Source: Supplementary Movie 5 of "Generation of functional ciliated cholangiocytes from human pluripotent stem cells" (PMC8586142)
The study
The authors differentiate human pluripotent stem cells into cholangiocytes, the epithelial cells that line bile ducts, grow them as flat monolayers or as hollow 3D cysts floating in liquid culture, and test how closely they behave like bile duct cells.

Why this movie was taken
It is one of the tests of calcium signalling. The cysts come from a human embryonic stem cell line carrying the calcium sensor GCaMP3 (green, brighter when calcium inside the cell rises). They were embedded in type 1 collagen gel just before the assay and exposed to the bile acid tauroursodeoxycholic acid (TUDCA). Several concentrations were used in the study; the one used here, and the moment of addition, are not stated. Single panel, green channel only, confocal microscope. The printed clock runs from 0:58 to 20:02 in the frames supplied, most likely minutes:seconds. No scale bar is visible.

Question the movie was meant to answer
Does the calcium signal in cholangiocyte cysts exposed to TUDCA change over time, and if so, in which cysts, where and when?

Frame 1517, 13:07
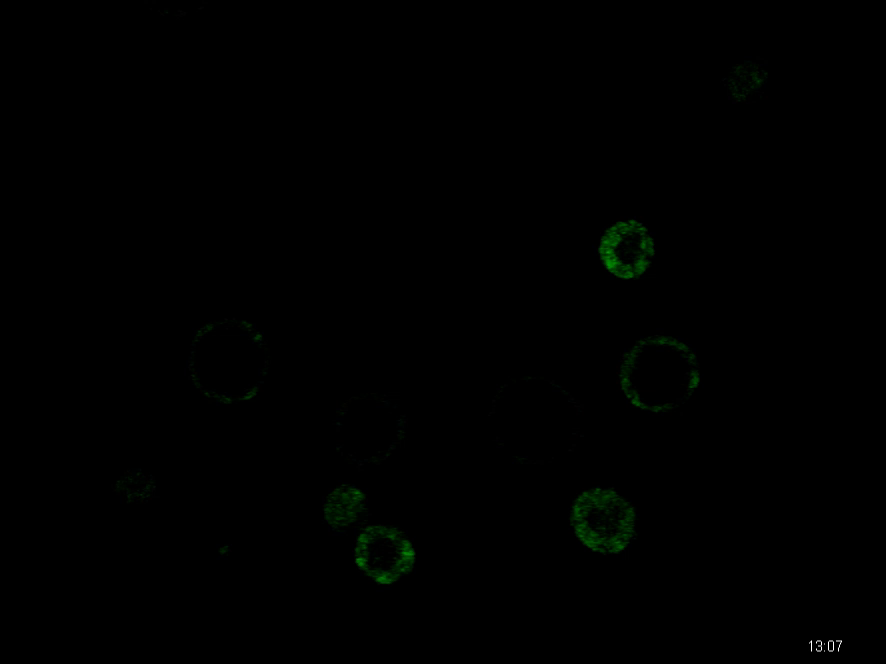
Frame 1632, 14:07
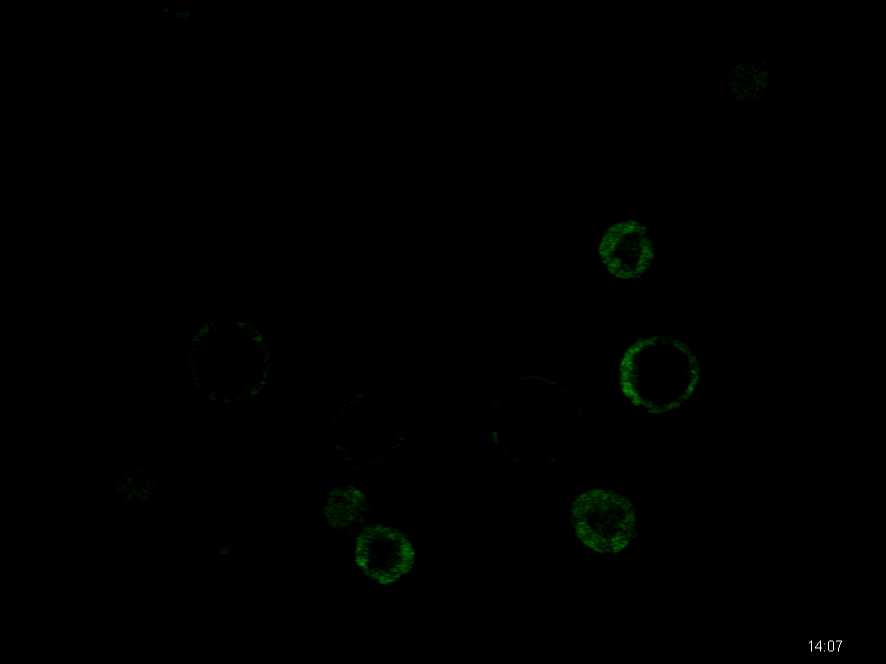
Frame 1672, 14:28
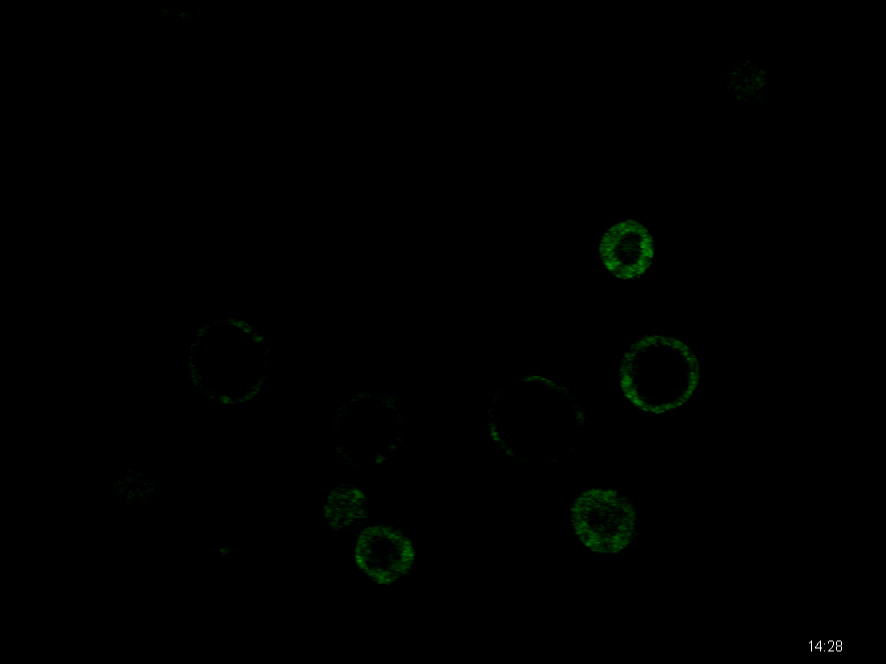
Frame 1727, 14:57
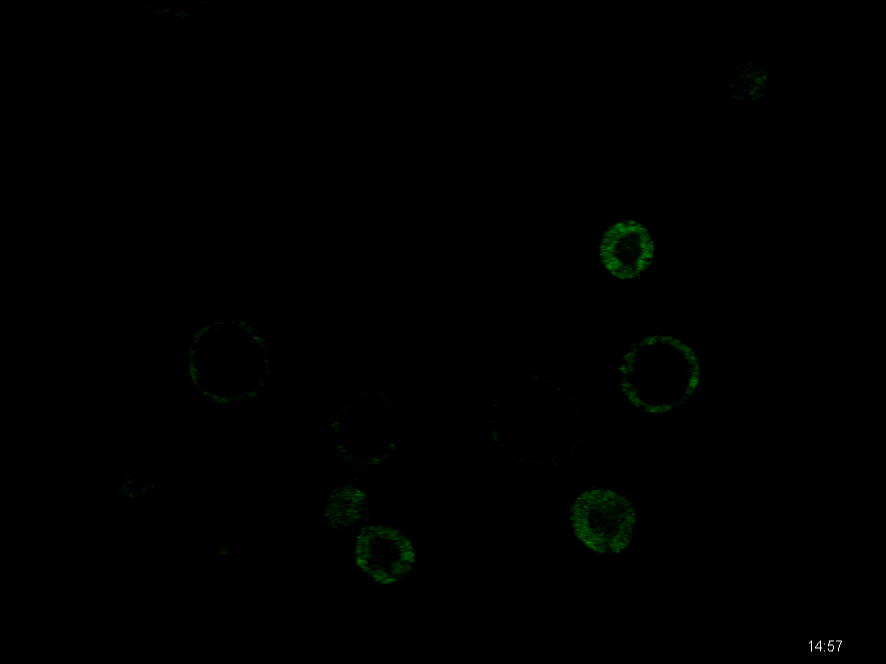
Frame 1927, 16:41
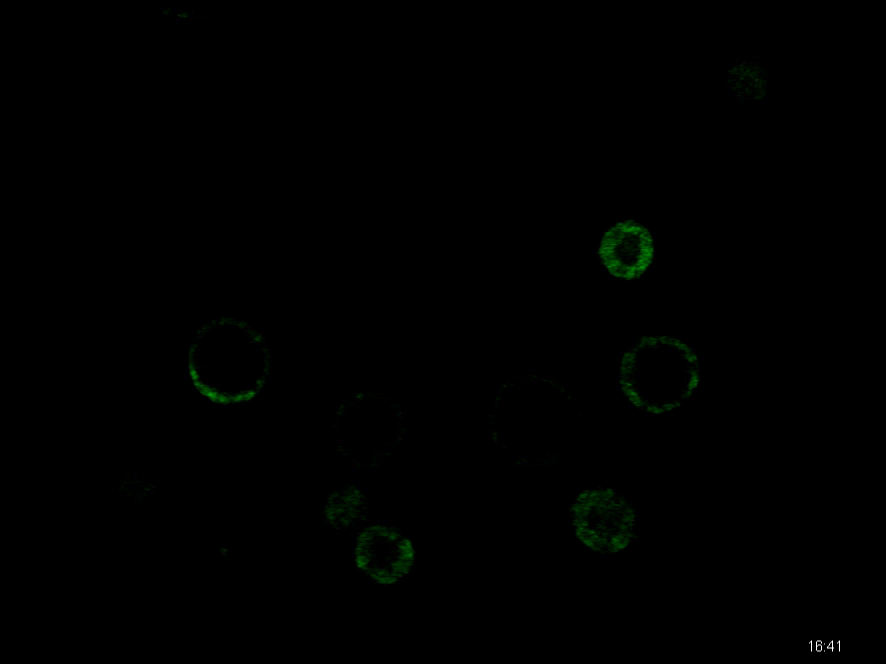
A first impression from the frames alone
Calcium activity passes along three separate cysts in the same order, possibly more than once. Seen: at 14:02-14:07 an arc of the large cyst lights on the wall facing the central cyst. The central cyst starts at 14:11 on the wall facing that neighbour. The cyst above the touching pair brightens at 14:36 on the wall facing the central cyst. A similar order is suggested at 8:18-8:27, about 8:30 and about 8:35 (frame 994 shows faint signal on the facing side of the third cyst), and again at about 19:24, 19:31 and 19:56. Known: cholangiocytes release ATP and respond to it. Inference: ATP or another diffusible signal could relay calcium between cysts that share no cells, through the gel. Every one of these walls also fires at other times, so chance remains a real alternative.

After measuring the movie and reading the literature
Two neighbouring bile duct cysts flash together
In one movie of bile-acid-treated bile duct cysts, all three calcium bursts on one cyst's wall came within ten seconds of a burst on the facing wall of its untouching neighbour, but with no fixed order, and a relay onward to a third cyst was seen only once and is not distinguishable from chance.

Stated first: the tests that would show a relay cannot be run here. No ATP blocker was used, no single cyst was stimulated, and cysts out of the plane are invisible. The test that could be run on the three-cyst order came out against it.

The sequence the first reader described is there, once. At 14:03 the large right cyst lights on the wall facing the central cyst. About eight seconds later the central cyst lights on its facing wall, to fifteen times its resting level, and some twenty seconds after that the third cyst brightens faintly. Frames are not repeated and three bystander cysts stay steady.

Between the first two cysts the link looks real. All three bursts on the central cyst's facing wall, 3 of 3, fall within ten seconds of a burst on the facing wall of its neighbour, where about 0.3 are expected (p 0.008). Its south wall shows no such link (2 of 8, p 0.15), and the facing records remain correlated when all three episodes are cut out. But this is one pair in one movie, with windows chosen afterwards, and whole-cyst tests do not reach significance.

The order is not fixed. The lags are 0, 10 and minus 2 seconds, and two of the first cyst's five bursts had no partner. In the main event the far wall of the central cyst begins to creep up before the first cyst's jump. At 8:18 the first cyst starts on its far side. A shared local trigger explains this at least as well as a message passed from cyst to cyst.

The third step fails. Facing walls of the central and third cysts are related no more than chance, none of four bursts falls within ten seconds, facing triplets number zero, and the third cyst's wall is as bright five other times. Its largest burst follows the far-left cyst instead. In favour, one whole-cyst chain occurs where 0.04 is expected, but this falls to p 0.17 once the first link is taken as given. The central and third cysts do share some bursts on walls that do not face each other.

The paper reports only maximum responses to this bile acid. ATP release by cholangiocytes under such bile acids is known. What is left as new is coincident bursting in one pair of separate cysts, of unknown cause.

Verdict: seen, a single three-cyst sequence and coupled facing walls in one pair; not supported, a repeated relay; untested, the mechanism.

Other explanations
1. ATP or another diffusible signal crossing the gel from A to B. For: 8 s lag in the main event over about 54 px between facing sector centres, a plausible diffusion time if cysts are 100-250 um wide (inference; no scale bar); bile acids release ATP from cholangiocytes (review). Against: lags 0, +10, -2 s give no consistent leader; B's far wall pre-rises before A's jump; 2 of 5 A bursts have no B partner. About 30% for A-B, about 10% for the three-cyst relay.
2. Shared local trigger (uneven TUDCA, fluid or gel movement, an unseen out-of-plane cyst) acting on A and B. For: no fixed order; both A's lower-left and B's far wall creep up from 835 s; staggered bath arrival is seen in Movie 6 and Supplementary Fig. 14d. Against: E, F and G do not step (21.9 to 20.9, 21.0 to 22.0, 14.7 to 15.0), so it must be local. About 40%.
3. Chance among frequent bursts. For: few events, post hoc windows, whole-cyst p 0.07-0.25, low-threshold triplets equal to null. Against: facing-wall count and correlation. About 25% for A-B, about 75% for C.
4. Artefact. Against: no duplicate frames or visible drift, bystander cysts steady. Below 3%.

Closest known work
Nearest opened: PMC6321159, review: UDCA/TUDCA make cholangiocytes release ATP and raise calcium by autocrine P2Y action; hepatocyte ATP acts on bile duct cells; cites Schlosser 1996 (title only seen) for signalling between isolated hepatocytes and bile duct cells by nucleotides. Same: agonist, cell type, signalling without contact. Differs: no separate cysts in gel. Left as new: coincident bursts in one pair of untouching cholangiocyte cysts, cause unknown.
PMC8548913 (opened): calcium waves reach neighbouring mouse cholangiocytes through ATP/P2X4; 2D, osmotic trigger.
PMC10790754 (opened): ADP/P2Y1 intercellular calcium waves in rotavirus infection; cell monolayers.
PMC4459444 (opened): bile acids release ATP in pancreatic duct cells, only weakly for taurine-conjugated CDCA.
PMC13738475 (opened, only its abstract available): fibroblast spheroids in collagen, mechanical and calcium waves between neighbouring cells.
PMC5640625 (not opened; abstract): astrocyte waves spread distally by ATP.
Eight searches returned no paper on calcium relay between separate cholangiocyte cysts.

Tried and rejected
Artefact. Repeats as full three-cyst chains. B->C facing relay. A consistent A-first order. A->H as a firm link: p 0.09 and 0.16, 3 of 5 within 30 s but 0 of 5 within 15 s. C-D correlation, resting on one or two bursts. Low-p pairs in the ten-cyst scan, uncorrected. B south with C far wall, not facing and uncorrected. First script ran out of memory after loading. An earlier draft said two of the three largest flashes had a neighbour link; that count was not measured and is withdrawn.

